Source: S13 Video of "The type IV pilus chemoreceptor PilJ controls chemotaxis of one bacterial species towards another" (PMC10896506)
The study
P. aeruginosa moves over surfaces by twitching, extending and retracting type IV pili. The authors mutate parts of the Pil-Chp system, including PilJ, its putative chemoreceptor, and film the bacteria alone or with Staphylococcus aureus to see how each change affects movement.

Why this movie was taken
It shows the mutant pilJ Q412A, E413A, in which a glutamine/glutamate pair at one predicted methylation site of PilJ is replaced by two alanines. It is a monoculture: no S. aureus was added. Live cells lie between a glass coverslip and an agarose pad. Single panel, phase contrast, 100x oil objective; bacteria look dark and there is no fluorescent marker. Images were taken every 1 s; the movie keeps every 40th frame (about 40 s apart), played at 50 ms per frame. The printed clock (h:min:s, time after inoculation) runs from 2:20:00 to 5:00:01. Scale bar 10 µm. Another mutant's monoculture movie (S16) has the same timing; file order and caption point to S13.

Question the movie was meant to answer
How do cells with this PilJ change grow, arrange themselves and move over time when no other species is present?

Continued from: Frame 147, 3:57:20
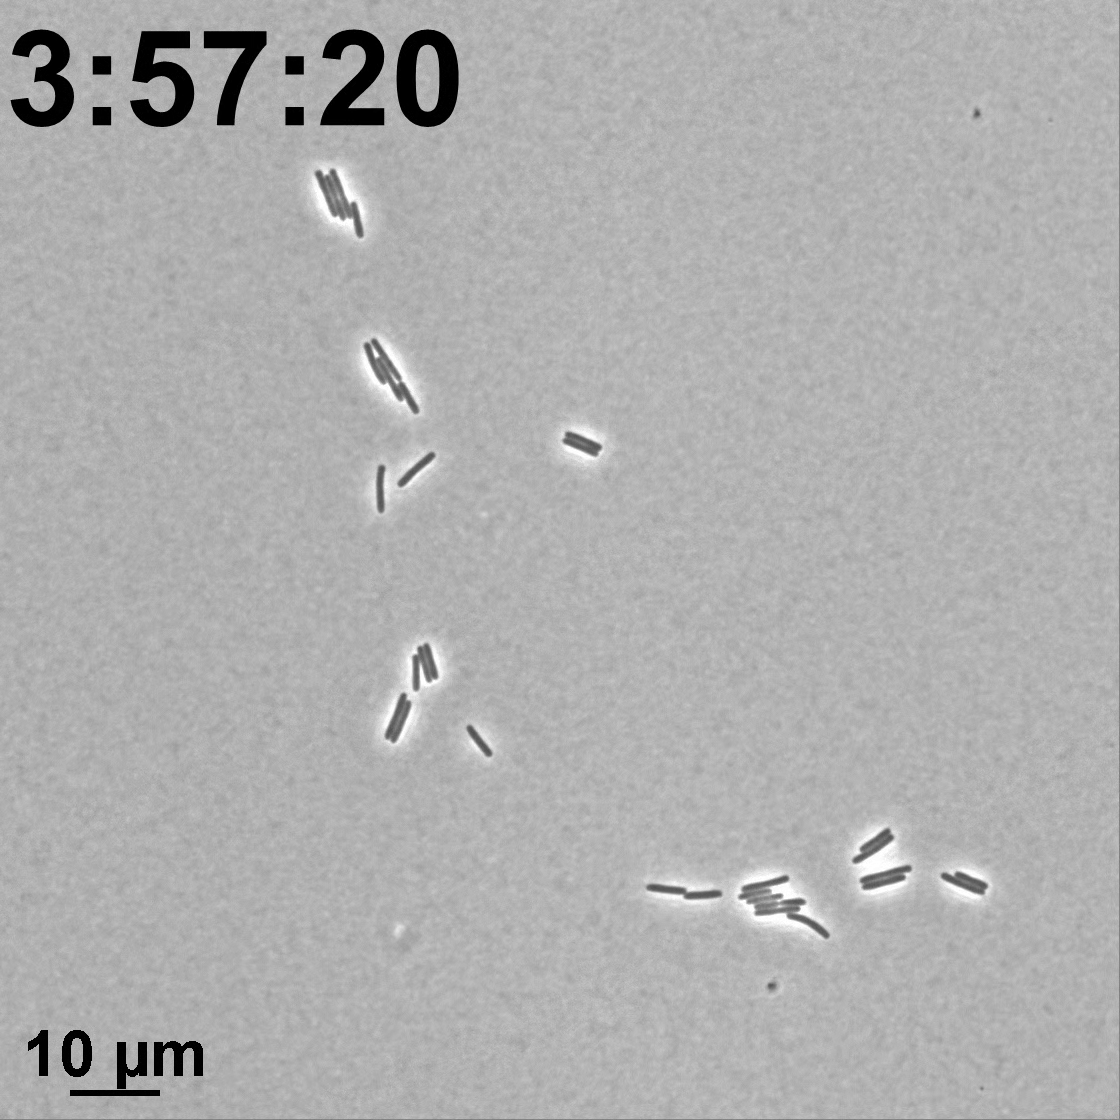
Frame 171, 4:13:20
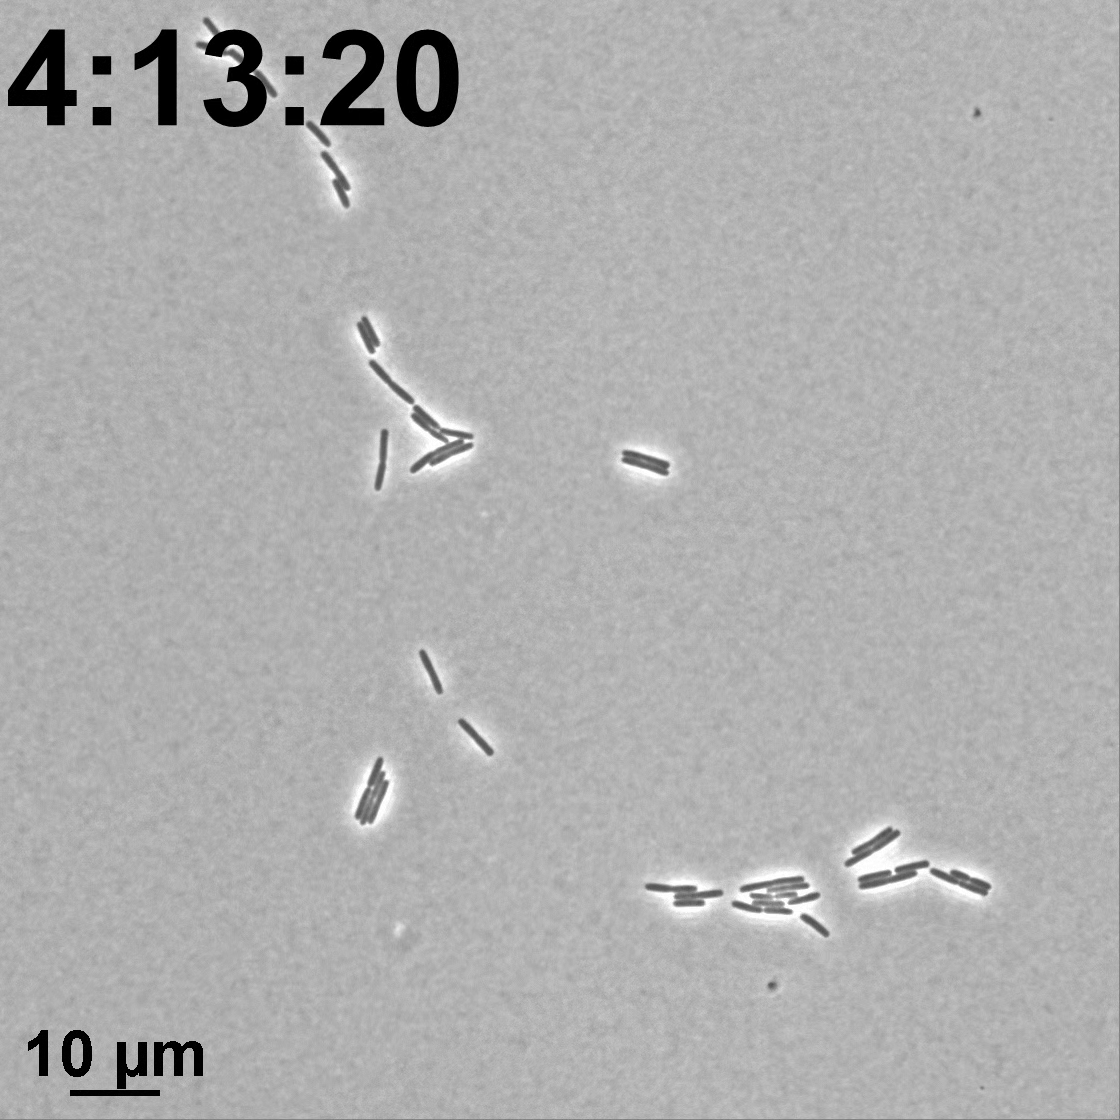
A second division wave is beginning while twitching continues to break groups apart and reassemble them. By 4:13:20, rods in several separated groups have become short end-to-end daughters, including in the mostly stationary farthest group, and others are long and kinked at midcell. About 45 minutes after the previous wave, this supports the earlier doubling-time estimate and shows that rough synchrony survives dispersal.

Around 4:00, one rod leaves its trio, crosses open surface alone at about 4 µm/min and joins a lone rod flank to flank by 4:05:20. Another has slid against the nearby pair, so leaving one group and joining another can be the same event. The middle foursome splits into two pairs and closes up again within minutes, then feeds rods toward the newly formed pair. The leading raft advances, then unravels after 4:08:00 into a chain roughly 25 µm long. Such rapid switching fits pilus pulling against weak cell-cell adhesion, with polarity reversals a possible cause of the returns.

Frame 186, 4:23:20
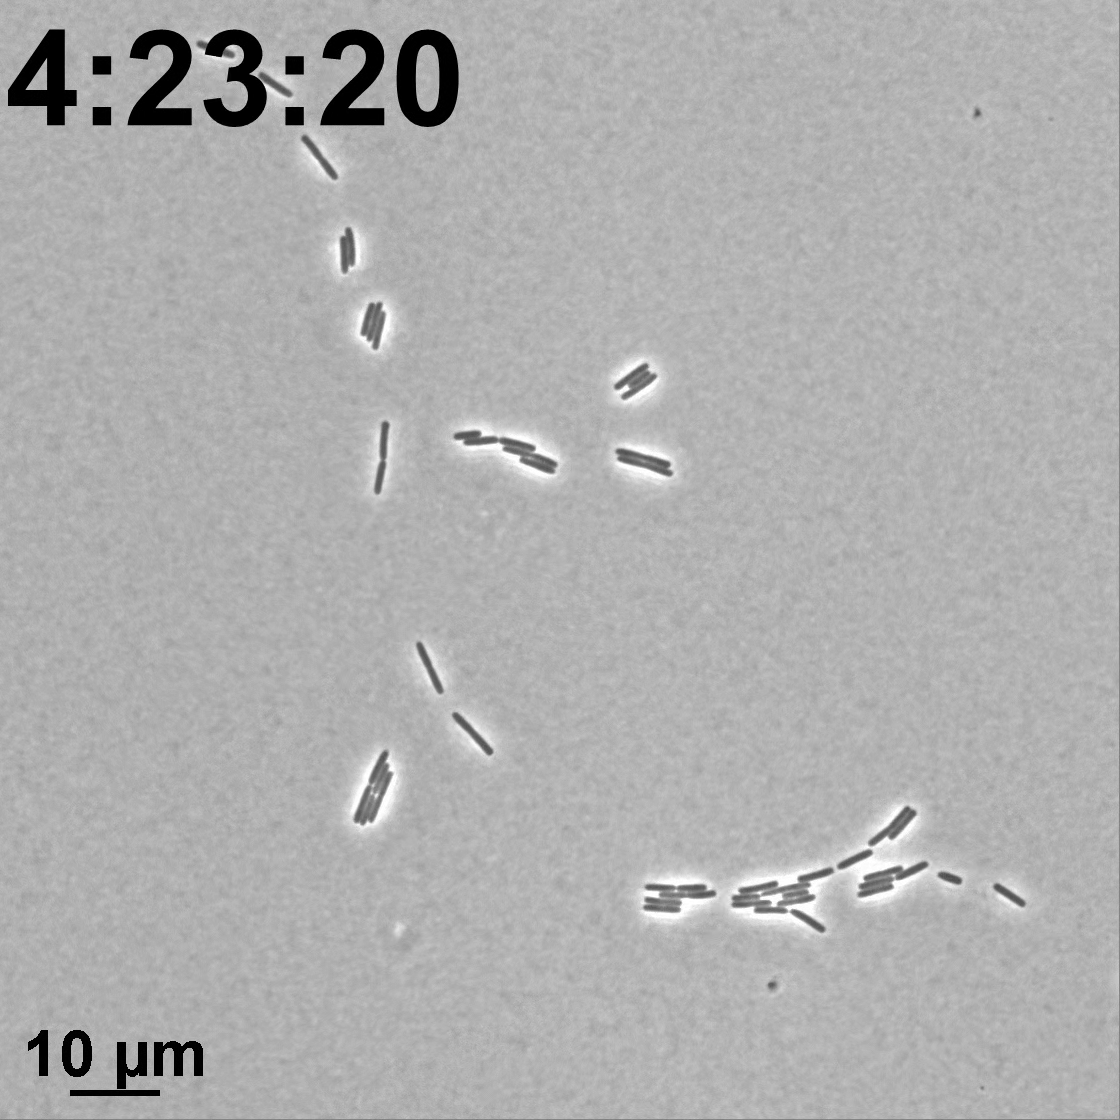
The division wave keeps running, and many of the short daughters start to move soon afterwards. The kinked rod in the middle chain separates into two daughters that part company around 4:20: one slides alongside the neighbouring pair as a compact trio, while the other twitches about 6 µm in 40 s, near 9 µm/min, and lies against the group on the opposite side by 4:21:20. Farther along, two staggered short rods align flank to flank by 4:14:40, then leave the longer rod beside them. The V-shaped group folds into a raft within 40 s and splits, and a small packet of short rods travels off at roughly 2.5 µm/min.

The farthest group, quiet since about 3:50, becomes active again: a pair departs at about 3 µm/min and crosses the field edge around 4:21, so counts now miss cells, while other daughters string out toward the central raft.

Division still does not guarantee movement, since one pair of daughters stays end to end. Two lone rods lengthen in place from about 5 to 6 µm without visibly dividing, so growth continues but synchrony is loosening. Lower adhesion of short cells or renewed pilus activity could explain post-division departures.

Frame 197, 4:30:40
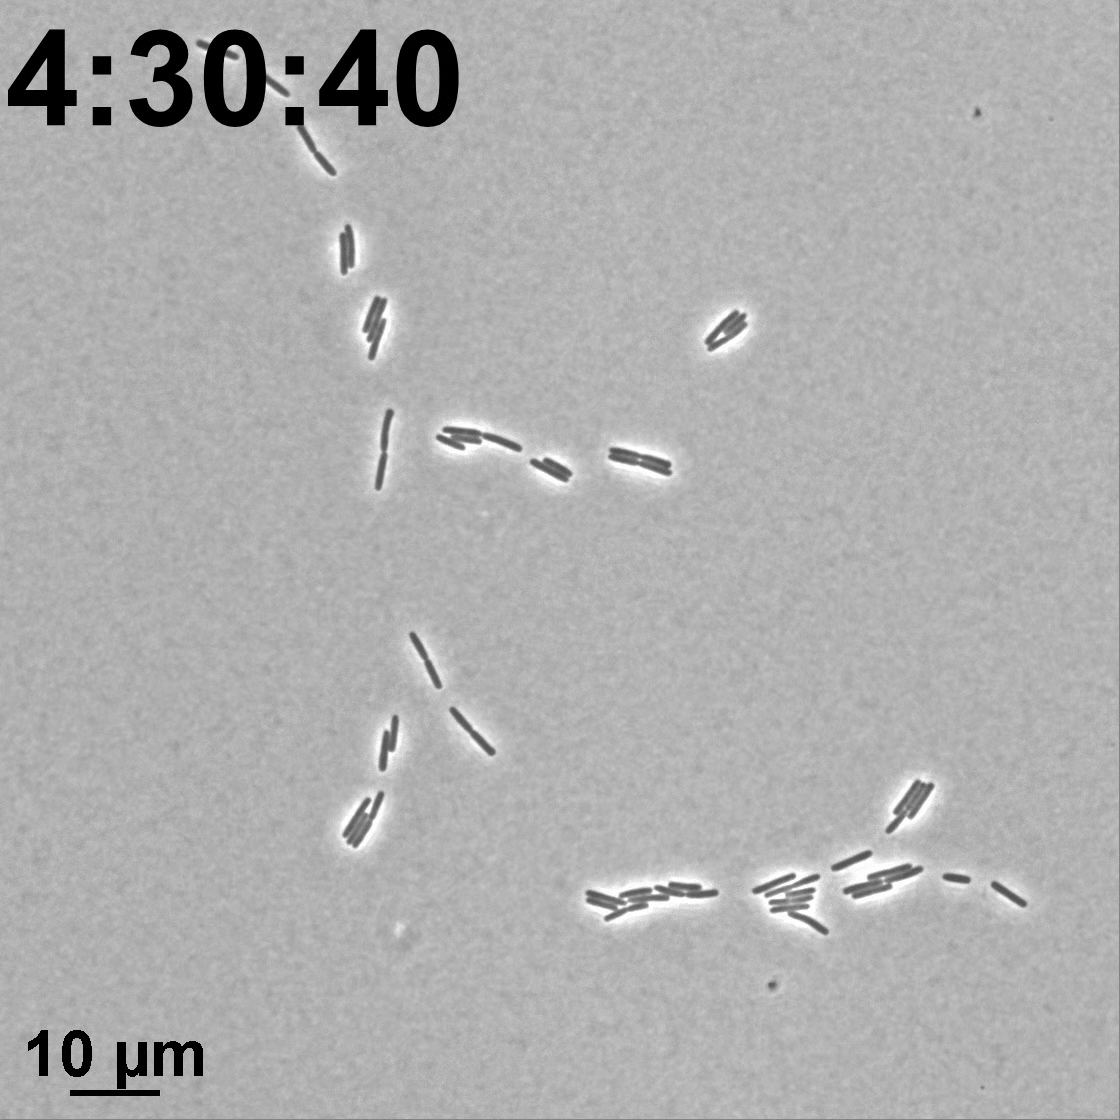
Late dividers are joining the second wave while recent daughters disperse. One of the lone rods that only lengthened before now looks like two end-to-end daughters, and the other is notched near midcell. The pair of long rods lying flank to flank also resolves at midcell into two tiers. Synchrony has therefore spread over perhaps 15 to 20 minutes, but growth has not stalled.

The small raft of short daughters stretches, then breaks by 4:28:00, freeing a pair of rods. The travelling packet creeps at about 1 µm/min, then covers about 5 µm in the final 80 s, roughly 4 µm/min, its members sliding but staying together. In the farthest group, one cluster pushes about 6 µm outward after briefly touching its neighbour, probably taking cells from it.

One small raft stretches into a staggered line, closes within 40 s and stretches again with little net travel. Growth cannot reverse like this; alternating pilus pulls, possibly with polarity switching, probably can.

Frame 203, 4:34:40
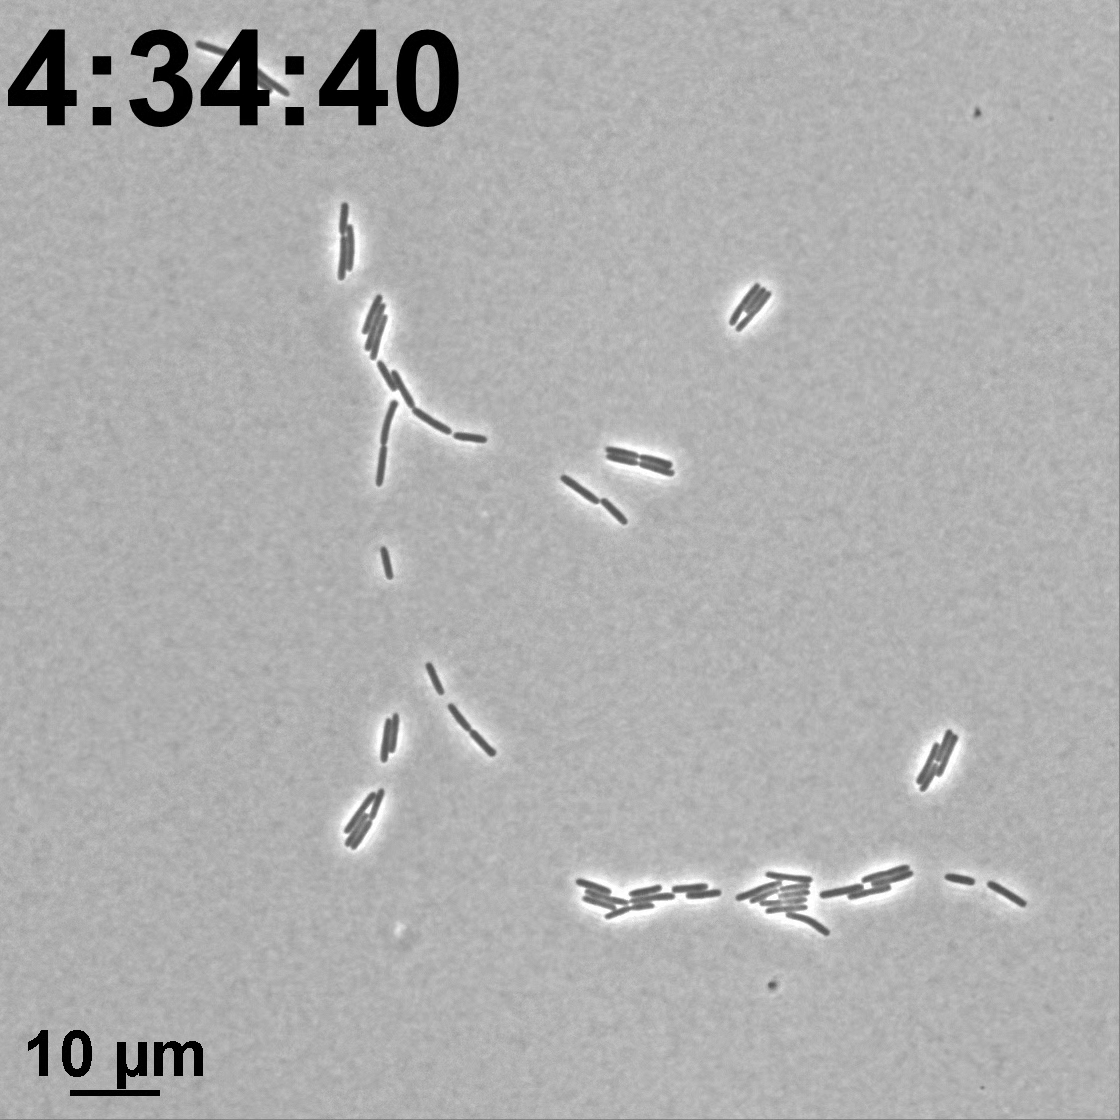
The late second-wave divisions are releasing single daughters that twitch away while their sisters stay. One lone end-to-end pair separates around 4:34:00. Its upper daughter then covers roughly 7 µm in 40 s, about 11 µm/min and the fastest run seen so far, while its sister barely moves. Another such pair splits by 4:33:20, and its lower daughter travels to a nearby side-by-side pair, arriving at its pole by 4:34:40. The rod notched earlier now looks like two daughters, still in line. Sisters inherit different poles, so pilus machinery at only one active pole, or unequal signalling, could explain the contrast; neither is visible here.

Groups are also remodelled. A compact foursome slides to a resting end-to-end pair, then unfolds within 40 s into a chain that links it to the raft beyond. A flank-to-flank pair shears into single file. Two small packets creep outward at only about 1 µm/min, so contact with neighbours may slow cells, although packets have moved faster before.

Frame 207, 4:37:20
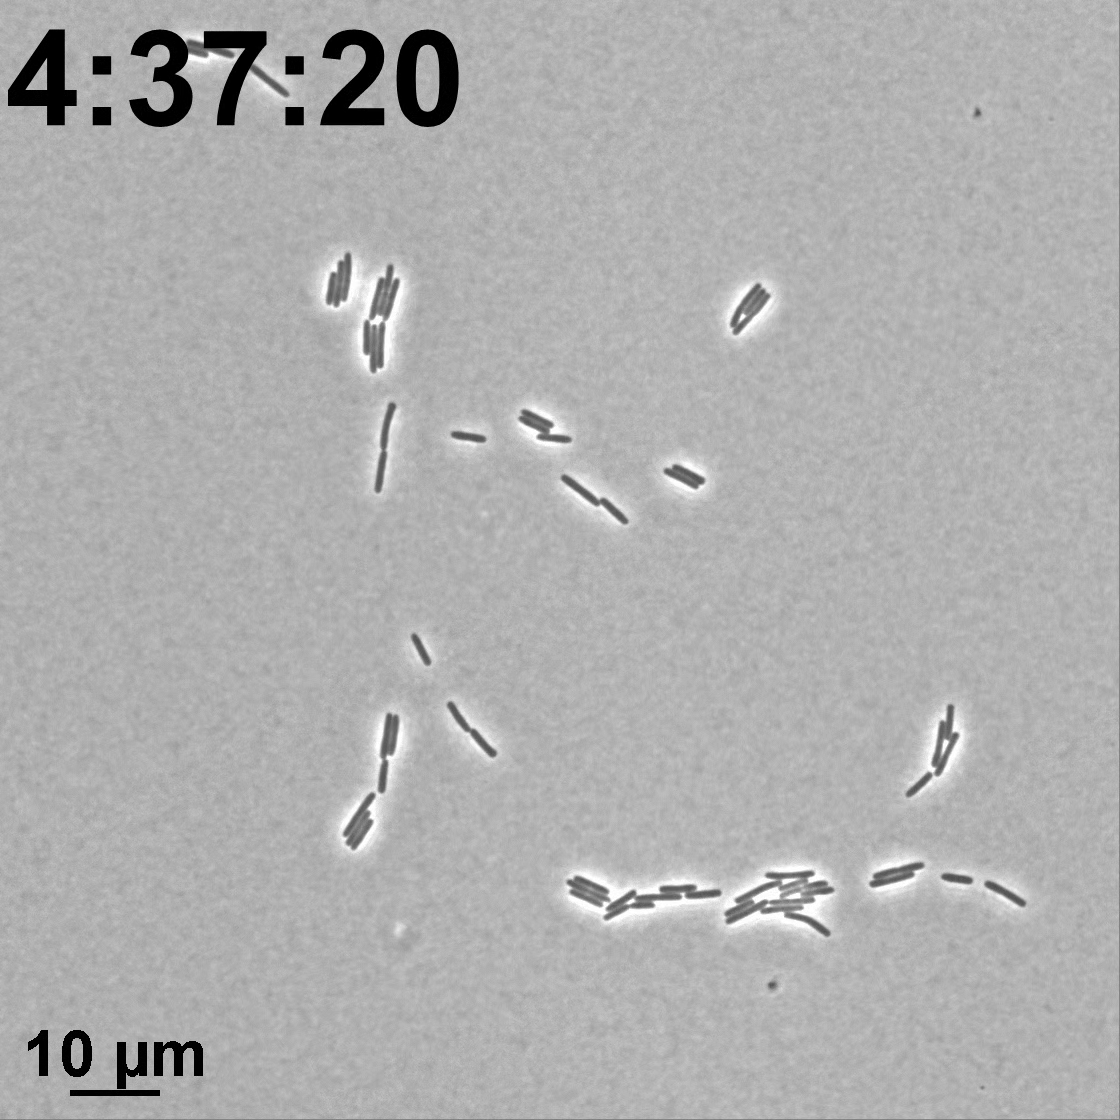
Single daughters and pairs keep switching partners by twitching. A lone short rod, probably the daughter that just made the fast run, keeps going for about 25 µm in 160 s, close to 10 µm/min. It reaches an end-to-end pair, turns obliquely, lies briefly beside a solitary rod, and by 4:37:20 one of those two has reached another pair. Because they were so close, which one left is uncertain, but contact does not always capture a cell.

That pair comes from a two-tier foursome that parts at its division plane after 4:36:00. One half moves about 6 µm in the last 40 s, matching a lone cell, which weakens my suggestion that contact slows cells; the other half shifts only slightly away.

Elsewhere, the chain leaves its end rod behind, and its other three rods fold into a second tier against the raft. Retracting pili could reel them in, with lateral adhesion aligning them. Another raft releases a rod that now bridges to a neighbouring pair.

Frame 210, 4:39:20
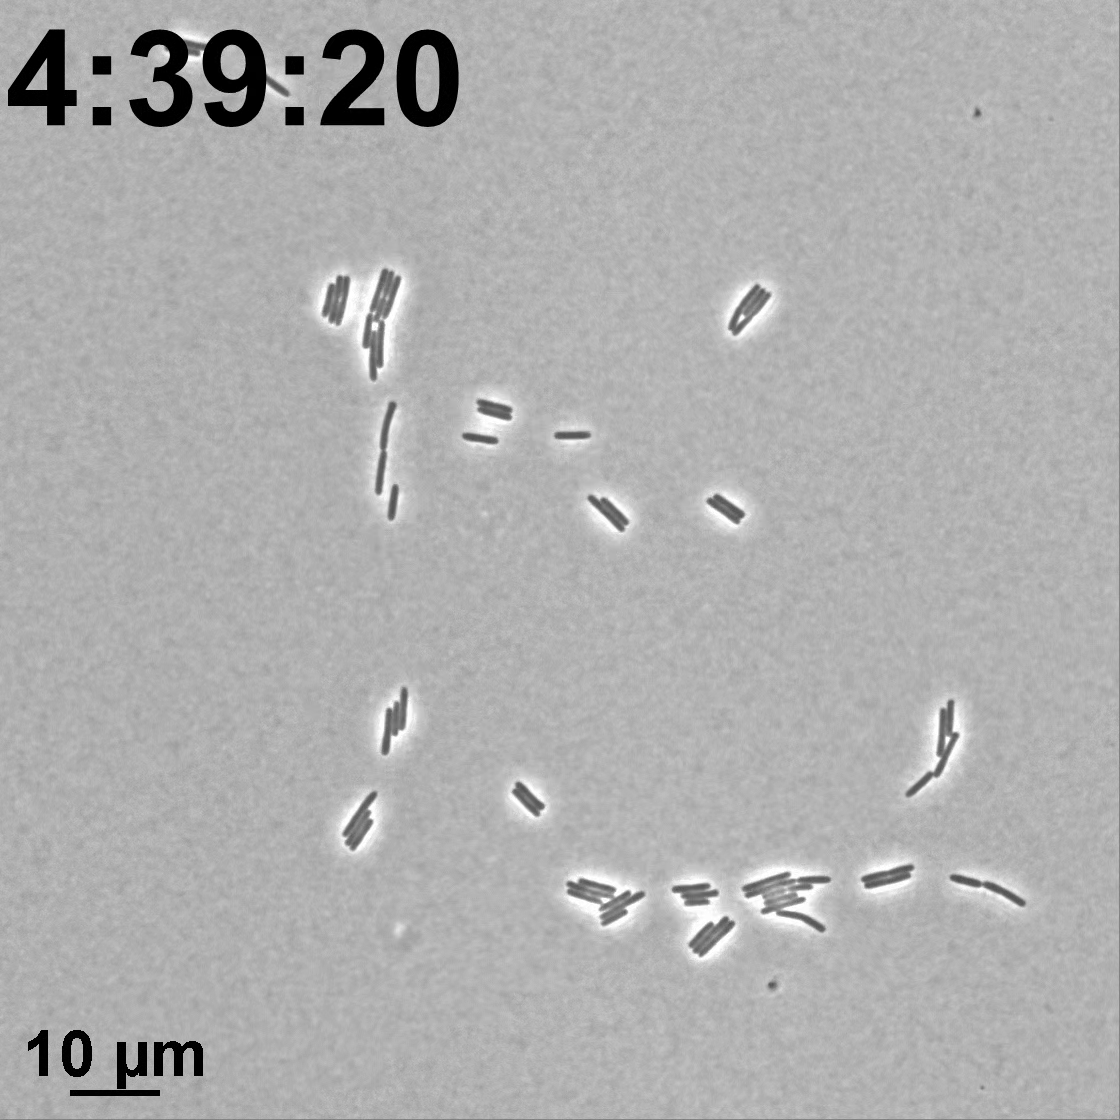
The bacteria keep trading partners by twitching, and realigning flank to flank can now be seen just before departure. One isolated end-to-end pair folds side by side within 40 s, then travels about 8 µm in the next 80 s, up to roughly 8 or 9 µm/min. That nears the fastest lone runs, so paired cells need not be slow. Another end-to-end pair folds by 4:39:20 but has not left. Pili pulling one rod along its partner, with lateral adhesion holding them, could produce both folds.

A lone short rod covers about 17 µm in 2 min and stops beside the pole of a resting pair. Elsewhere a trio splits in opposite directions, its pair approaching a lone rod. The bridging rod leaves its raft and joins the neighbouring pair as a compact trio. The long chain of groups breaks: a packet slides out of the central raft, while the bridging rods bunch into separate clusters. No new division is clear, so pili, not growth, drive this remodelling.

